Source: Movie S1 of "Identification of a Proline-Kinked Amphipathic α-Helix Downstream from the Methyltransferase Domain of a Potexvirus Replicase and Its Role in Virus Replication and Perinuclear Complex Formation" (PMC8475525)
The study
The authors work on Plantago asiatica mosaic virus (PlAMV), a plant potexvirus with a positive-strand RNA genome. They ask how its replicase associates with host membranes, using parts of the replicase, including its N-terminal methyltransferase (MET) domain, and amino acid substitutions within it.

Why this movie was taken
It is a time-lapse accompanying the still images of the unmutated, full-length MET domain (amino acids 1 to 404) fused to sGFP and expressed without virus infection. Nicotiana benthamiana leaves were agroinfiltrated to co-express MET-sGFP (sGFP, green) and ER-mCherry, a marker of the endoplasmic reticulum (red); overlap of the two appears yellow. Leaf epidermal cells were imaged by confocal laser scanning microscopy 24 h after infiltration. Single merged panel, no nuclear stain mentioned for this movie. The printed clock runs from 0 to about 56 s, with about 22 distinct frames (roughly 2.7 s apart, estimated from the frame count). Scale bar 20 µm.

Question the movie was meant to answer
Where is MET-sGFP relative to the ER in living cells, and how does its distribution behave over about a minute?

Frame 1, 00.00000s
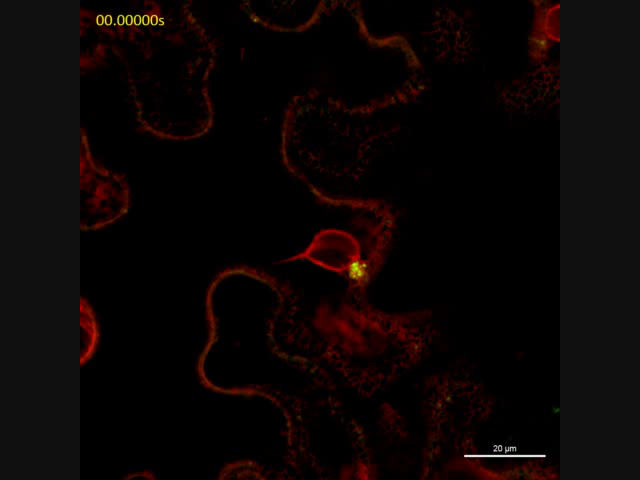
These are leaf epidermal pavement cells, in which a large central vacuole presses the cytoplasm into a thin layer along the lobed walls. The ER runs through that layer as a cortical network of tubules and small sheets, is continuous with the nuclear envelope, and is normally kept moving by actin and myosin. Positive-strand RNA viruses build their replication sites on host membranes, and potexvirus replicases associate with the ER (PMC9452766). Here the MET domain is expressed without virus, so the movie asks whether this part of the replicase can associate with the ER unaided, and how stable its distribution is.

At the start, ER-mCherry outlines the cortical mesh and a closed envelope about 12 µm long, almost certainly the nuclear envelope, with a tapering strand leading away that is probably ER in a cytoplasmic strand. MET-sGFP is far from evenly spread over this ER. Its brightest site by far is a cluster about 4 µm wide against the nucleus, made of submicrometre grains that also carry the ER marker. Fainter MET-sGFP lines the cell margins together with ER and marks a few puncta, but the dense ER patch below the nucleus and most of the nuclear envelope carry almost none. MET therefore occupies particular ER-associated sites and does not simply mark all ER. It may have gathered membrane into the perinuclear aggregate, although one frame cannot separate membrane binding from protein clumping among crowded ER. Whether the grains move or exchange is still open.

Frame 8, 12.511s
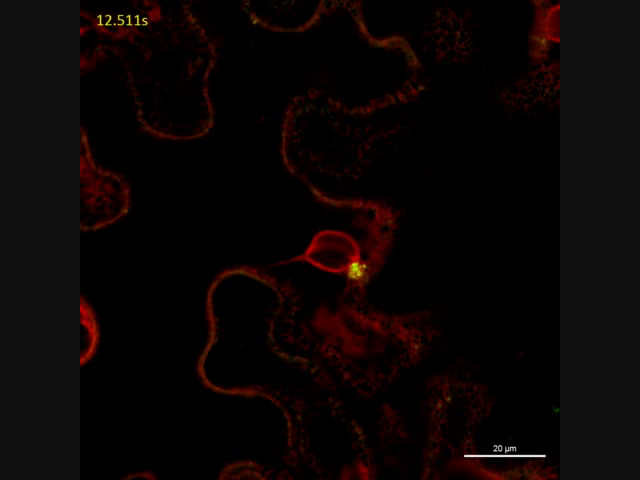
The ER around the nucleus keeps remodelling while the MET-sGFP aggregate stays put, so the two behave differently although they share membrane. Over 12.5 s the cluster keeps its size, its grainy make-up and its contact with the nuclear envelope; it moves by less than 0.2 µm and the nucleus by about half a micrometre at most. No grain visibly leaves or joins, though exchange of single molecules would not show.

Meanwhile, ER-mCherry thins between two dense bands of the ER patch below the nucleus, leaving an elongated dim zone of about 5 µm² where there was more continuous ER. ER sheet has probably drawn back there, or an organelle has pushed in. In the cytoplasm beside the nucleus, rounded gaps 1–2 µm wide that were already present persist and change outline. They are probably organelles that exclude the ER marker, although a small focus drift could also alter their edges. The strand from the nucleus can be followed almost to the cortical cytoplasm; its faint outer part was probably there at the start but cut off by video compression. This cytoplasm therefore appears active, and the aggregate is probably tethered to the nuclear envelope or too cohesive to be dispersed.

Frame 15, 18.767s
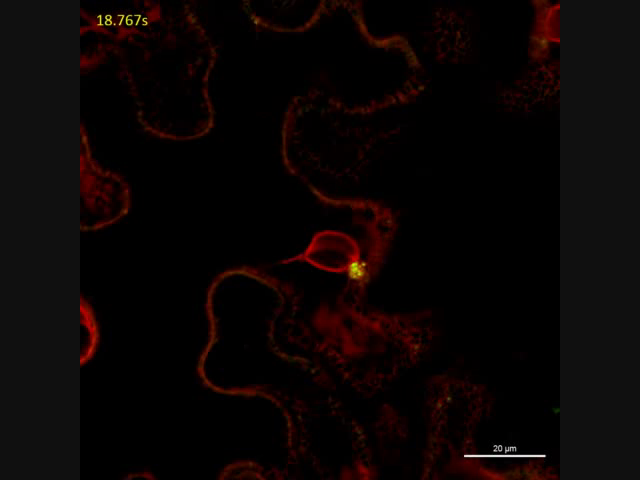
The MET-sGFP aggregate remains at the nuclear envelope for another 6 s while the ER around it keeps rearranging. The cluster has the same width and the same grains, including a small outlying one on the side away from the nucleus, but the whole pattern turns by roughly 10°. Grains carried separately by streaming should have scattered by now, and grains that turn together behave as one cohesive body; a tether would hold its position too, so the two may act together.

In the ER patch below the nucleus, the dim zone darkens into a rounded gap about 2.5 µm wide between the dense ER bands, as expected if an organelle has settled there or a sheet has opened. No MET-sGFP collects in it.

The ER strand from the nucleus now fades out after about 6 µm, and its base looks brighter. The strand has probably swung partly out of the optical plane, or ER has shifted along it; retraction is possible but not shown, and the faintest part of the strand is poorly preserved by compression. The gaps beside the nucleus persist with small changes in shape, which fits slowly moving organelles better than brief focus flicker. Faint MET-sGFP still lines the cell margins with ER, with no visible flow toward the aggregate.

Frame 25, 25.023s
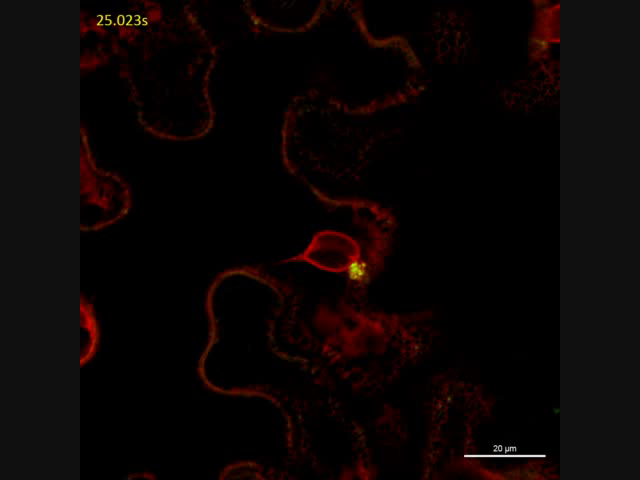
MET-sGFP stays held at one place on a membrane system that keeps changing shape around it. The perinuclear aggregate keeps its width and its contact with the nuclear envelope. Its grains look only slightly more tightly packed, too small a change to call compaction. A small MET-sGFP punctum on cortical ER well below the nucleus also stays in place, so immobility is not unique to the large aggregate.

The rest of the nuclear envelope still shows ER-mCherry with little visible MET-sGFP. In other cells, membrane proteins free to diffuse in the ER spread over micrometres in seconds, so this persistent contrast suggests that MET is retained, probably by self-association or by binding a local partner.

In the ER patch below the nucleus, the gap keeps its size of about 5 µm² while the surrounding sheet-like ER redistributes and now closes round its lower side. ER has probably wrapped an organelle there, since a gap that holds its size while its border is rebuilt is unlikely to be a mere tear in a sheet. The gaps beside the nucleus change shape slightly. The strand from the nucleus still extends about 6 µm, which argues against continuing retraction.

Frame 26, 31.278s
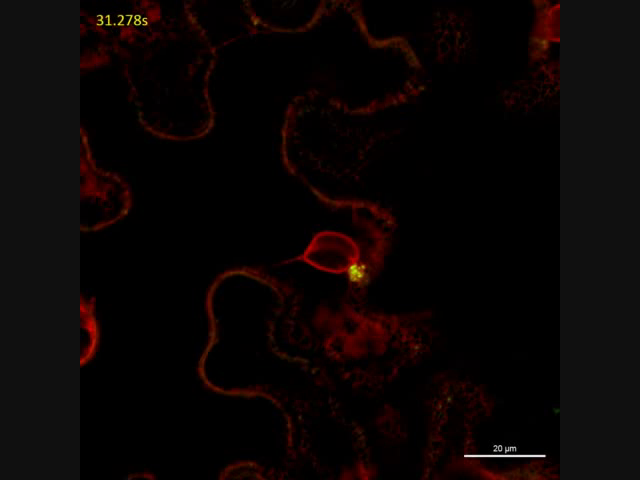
The ER keeps reshaping while the MET-sGFP aggregate keeps its grain pattern and its contact with the nucleus, now for half a minute. The aggregate makes its first clear move, about half a micrometre, and the nucleus shifts the same way by perhaps half as much; the grains travel together. The cortical MET-sGFP punctum below has not moved, so the retention inferred earlier still holds.

The clearest change is in the ER patch below the nucleus. A second gap, 2.5–3 µm wide, opens at its edge where there was mottled, mesh-like ER, and ER-mCherry now rims its outer side; its straight inner edge is partly a compression effect. The first gap persists. An organelle has probably moved in and the ER wrapped around it, though a sheet opening there would look similar. Neither gap gathers MET-sGFP.

In a neighbouring lobed region, a thin ER strand now bridges two stretches of cortical cytoplasm across the vacuole. It has probably drifted into the optical plane, but new extension is possible. The strand from the nucleus is dimmer near its base, so its ER has probably shifted; its faint tip is cut off by compression, so its length cannot be judged here.

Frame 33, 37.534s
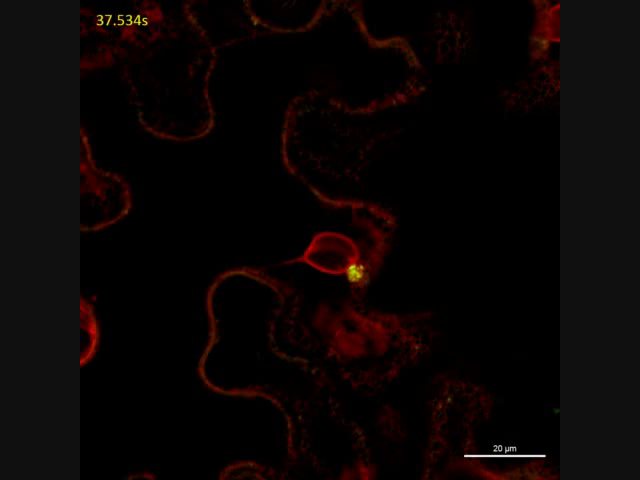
The ER beside the nucleus reorganises again within six seconds, while MET-sGFP remains gathered in its perinuclear aggregate. In the ER patch below the nucleus, the gap seen at the edge in the last note has lost its clear rim and filled with ER-mCherry, whereas the older gap inside the patch persists, darker and slightly larger at about 6 µm². The short-lived gap fits an organelle passing through or out of the optical plane, or a sheet opening and closing; the lasting one probably marks a slower organelle.

On the side of the nucleus above the aggregate, the diffuse ER between the envelope and the curved band of cytoplasm thins, so a darker space begins to part the two. ER or cytoplasm has probably drained from there, perhaps as the vacuole pushes in.

The aggregate and the nucleus each shift by only about 0.3 µm, and the grains stay together with none visibly escaping, which supports a cohesive body that travels with the nucleus. The cortical MET-sGFP punctum also holds its position.

The strand leaving the nucleus has a broader base, probably because ER was redistributed along it. The fine strand across the neighbouring vacuole persists, so it was not a momentary focus effect.

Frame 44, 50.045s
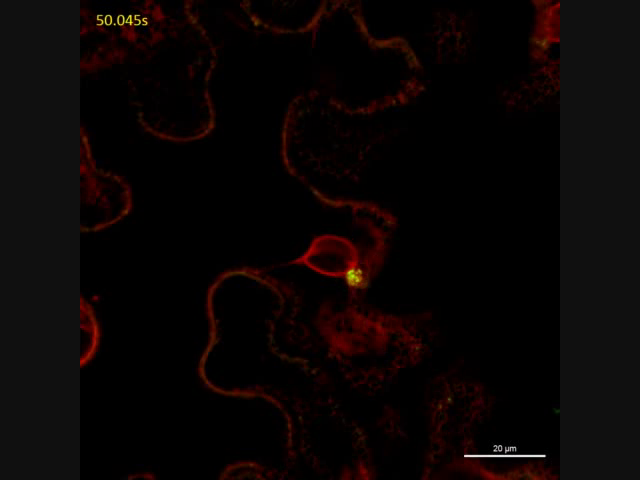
The ER around the nucleus turns over faster than the MET-sGFP aggregate, which stays intact even as it moves. The aggregate shifts by about 1 µm and the nucleus by about 0.7 µm the same way, with the grains still clustered and in contact with the envelope; the grain pattern also turns by several degrees as a unit. This shared movement supports physical attachment, though both could be carried in the same cytoplasm. The cortical MET-sGFP punctum stays in place.

In the ER patch below, the long-lived gap shrinks from about 6 to 3.5 µm² as ER-mCherry enters and begins to divide it. Sheet or tubules are probably growing across it, or an organelle is leaving. Between the aggregate and the patch, two loose strands of ER give way to one brighter link, so membrane has probably been gathered into a single cytoplasmic strand there. The dark space between the nucleus and the curved cytoplasmic band widens further.

The strand from the nucleus still reaches toward the cortical ER; its apparent loss for one time point ends at a straight compression boundary and is not evidence of retraction and regrowth. The fine strand across the neighbouring vacuole breaks up and disappears, and a short one appears farther along the same cortex, probably strands repositioned by cytoplasmic movement.

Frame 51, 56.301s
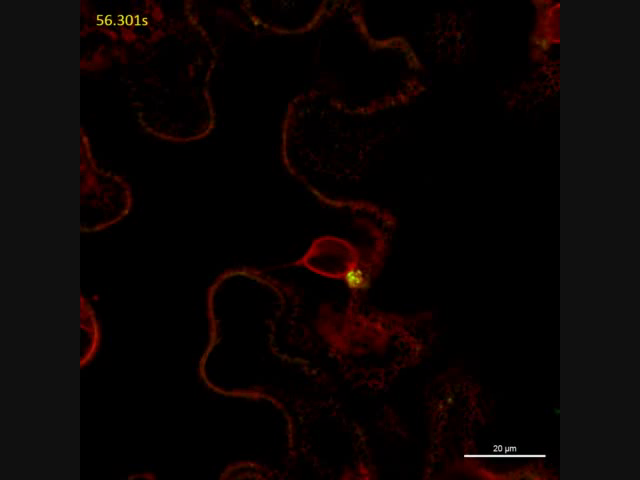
The ER keeps remodelling to the end of the movie, while MET-sGFP stays in one cohesive aggregate at the nuclear envelope. Nucleus and cluster move by only a fraction of a micrometre, and the grains remain together, turned by about 20° as a group since the start while the nucleus itself has not visibly rotated. The aggregate can therefore roll slightly against the envelope, so its attachment is probably flexible or limited to a small area.

In the patch below, ER-mCherry fills what was left of the long-lived gap, about 40 s after it became distinct, so it was a passing opening and not a fixed part of the cell. The ER link from the aggregate into the patch becomes slightly brighter still, as expected if membrane continues to collect in that strand. The polygonal mesh at the patch's lower edge has been there since the start and is no finer now. The strand on the other side of the nucleus persists, so it did not retract.

On cortical ER well below the nucleus, one MET-sGFP punctum holds its place beside a fainter, slightly dimmer neighbour, which may be leaving the optical plane.

Over 56 s, MET-sGFP therefore overlaps ER but is retained at particular sites, without needing other viral proteins. The movie does not show the aggregate forming, so the idea that MET gathers ER membrane remains untested, as does molecular exchange.

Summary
In these leaf epidermal cells, the ER forms a mobile network in the thin cortical cytoplasm, continuous with the nuclear envelope. MET-sGFP, made without virus, lies faintly along the cell margins and in a few puncta, but is concentrated in a grainy aggregate, about 4 µm wide, against one nucleus. The aggregate keeps its size, grains and nuclear contact from 0 to 56.3 s, while the membranes around it rearrange. In the ER patch below the nucleus, a gap develops by 12.5 s, is distinct at 18.8 s, is largest at 37.5 s, shrinks by 50.0 s and is filled at 56.3 s; a second gap at 31.3 s is gone by 37.5 s. From about 31 s the ER between the nucleus and the neighbouring cytoplasmic band thins, and by 50.0 s a single brighter ER strand joins the aggregate to the patch. A strand spans a neighbouring vacuole at 31.3 and 37.5 s and is gone by 50.0 s.

Nucleus and aggregate each travel about 2 µm, of which up to half a micrometre may be drift of the leaf. The aggregate does so almost entirely after 25 s, so "stays put" holds relative to the nucleus, not the cell. Actin and myosin, the main drivers of plant ER movement (PMC4033215), probably power the remodelling, but neither was labelled.

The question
The movie answers partly. MET-sGFP overlaps ER-mCherry at the cell margins and, most strongly, in the perinuclear aggregate, while the dense ER patch and most of the nuclear envelope show almost no MET-sGFP (0, 31.3 and 56.3 s). It therefore does not simply follow ER abundance. Its distribution is stable: the aggregate persists through 18.8, 31.3, 37.5 and 56.3 s and moves with the nucleus, and a cortical punctum holds its position. No visible grain leaves or joins. Small puncta and a large ER-associated perinuclear complex are what later work reports for this domain (PMC10345747).

Overlap at this resolution supports ER association but cannot show membrane insertion or direct binding, or separate these from protein clumping among crowded ER. Aggregate formation and molecular exchange are not shown, and nor is the need for particular residues.

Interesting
First, the aggregate follows the nucleus, yet its grains turn by about 20° as a group while the nucleus does not visibly rotate. This could mean a flexible link to the outer nuclear envelope, or both being carried in the same cytoplasm. Attachment is not universal: in the companion movie a similar body travels about 35 µm along an ER strand in 19 s, while a small one stays at the nucleus. I am fairly sure of the shared movement, moderately sure of the turning, which one optical section could exaggerate, and unsure of the link. Tracking both in 3D, with actin depolymerised or the nucleus displaced, would test it.

Second, the aggregate consists of submicrometre grains that stay together. They could be vesicles, folded ER or protein condensates. I am confident of the graininess but not its cause. Correlative electron microscopy would show the structure; FRAP of MET-sGFP and ER-mCherry would test exchange and membrane continuity.

Third, MET-sGFP accumulation appears uneven between cells: a nuclear profile at one edge of the field has a weaker accumulation beside it, and a rounded ER profile at the opposite edge has only a faint line of MET-sGFP along its outer side and no aggregate. Expression dose might set aggregation, but single sections can miss aggregates, so my confidence is low. Whole-cell z-stacks across expression levels would test this.

